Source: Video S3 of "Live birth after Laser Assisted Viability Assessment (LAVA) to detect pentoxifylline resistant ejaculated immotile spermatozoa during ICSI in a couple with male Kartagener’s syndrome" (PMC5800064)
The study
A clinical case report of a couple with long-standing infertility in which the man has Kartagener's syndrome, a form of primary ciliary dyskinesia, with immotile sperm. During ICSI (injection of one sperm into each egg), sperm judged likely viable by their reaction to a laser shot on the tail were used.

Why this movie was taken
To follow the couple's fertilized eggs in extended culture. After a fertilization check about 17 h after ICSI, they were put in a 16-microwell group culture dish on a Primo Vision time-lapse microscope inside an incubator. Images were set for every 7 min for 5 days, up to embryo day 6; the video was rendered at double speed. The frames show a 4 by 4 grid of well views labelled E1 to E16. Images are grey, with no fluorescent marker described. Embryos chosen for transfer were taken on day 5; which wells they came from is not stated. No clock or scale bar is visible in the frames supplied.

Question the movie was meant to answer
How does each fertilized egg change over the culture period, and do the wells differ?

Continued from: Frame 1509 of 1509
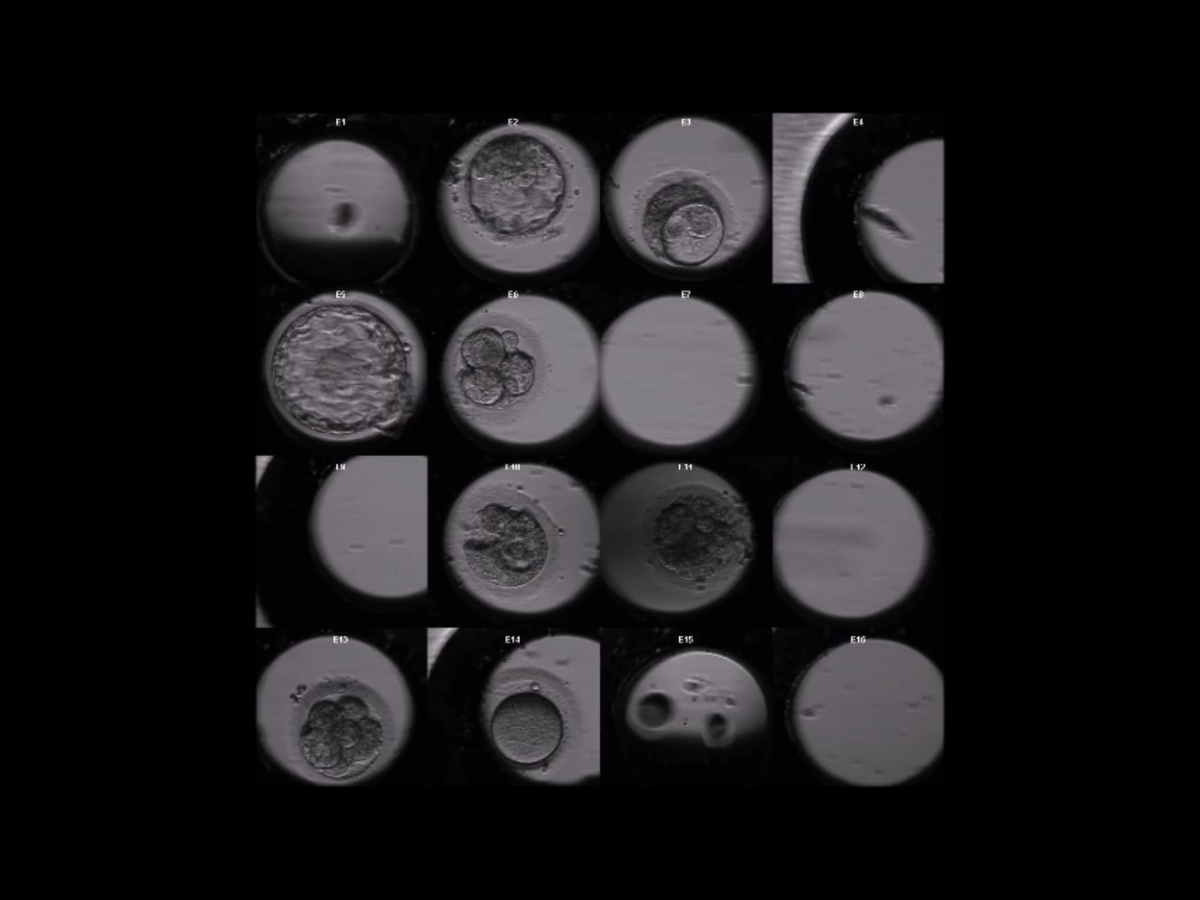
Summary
Human embryos start on egg-stored supplies, divide without growing, compact through cell adhesion, then pump fluid into a blastocoel behind a sealed trophectoderm. The times below are estimates that assume even pacing over five days from about 17 h after ICSI.

Ten zygotes were present; pronuclei were visible in only some. E2 cleaved first, near frame 67 (about 22 h), and first cleavages were often uneven or fragmented. E7 reached four cells by frame 361 (about 46 h), while E2 and then E9 entered the third cleavage round before E7. E9 probably compacted from frame 748 (about 77 h), and E7 by frames 909-965 (about 90-94 h). E9 opened pale spaces by frame 1037 (about 99 h) and E7 by 1093 (about 104 h). E9 expanded before both were removed by frame 1189 (about 112 h), probably for transfer.

E5 expanded by frame 1325, collapsed near 1482 and had largely refilled by 1509. E2 cavitated more slowly. E10 opened uncertain fluid spaces and E11 compacted unstably. E13 kept dividing without compacting, E6 kept three large cells, E3 probably degenerated, and E14 never divided.

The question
The movie answers this partly. It clearly shows that the wells differ: by frame 1093 E9 is cavitating while E14 is one cell, and by frame 1509 E5 and E2 are blastocysts while E6 and E13 are not. Zygotes made with this man's sperm can therefore cleave, compact and cavitate. Frames 361, 729 and 1093 show the divergence, and frame 1189 follows the removal of E7 and E9.

Exact cell counts, chromosomes, causes of arrest and implantation potential cannot be seen. The movie has no control embryos, so it cannot separate sperm effects from egg or culture effects. The later fate of E7 and E9 is also unseen.

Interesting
1. E9 fragmented heavily yet was probably first to compact and first to cavitate. Its smooth side kept dividing beside the fragments, and some small bodies stayed outside the compacted mass, so enough blastomeres survived to build an epithelium. A live birth from a heavily fragmented embryo has been reported elsewhere (PMC6077517). The outcome is clear, the mechanism uncertain. Membrane and chromatin imaging could trace fragments; genome sequencing of fragments and blastocyst cells could test whether abnormal chromosomes were excluded.

2. E5 lost fluid repeatedly: near frame 1165, by about a quarter of its volume near 1315, by about half near 1417, and by about four fifths near 1482, refilling each time. Its outer layer probably leaked and resealed. I am confident of the volume changes, less so of the cause, which is also unsettled in other human blastocysts (PMC10546075). Tracer dye entry, junction imaging in donated embryos and pressure measurements could separate junction failure from mitotic leakage.

3. E6 probably went directly from one cell to at least three within about half an hour, then kept three large cells after a later division attempt in one of them failed to last. A multipolar spindle, perhaps from abnormal sperm centrioles, could explain this, but an egg-derived error is equally possible. Centrin and tubulin staining of similar zygotes and single-cell sequencing would test it.

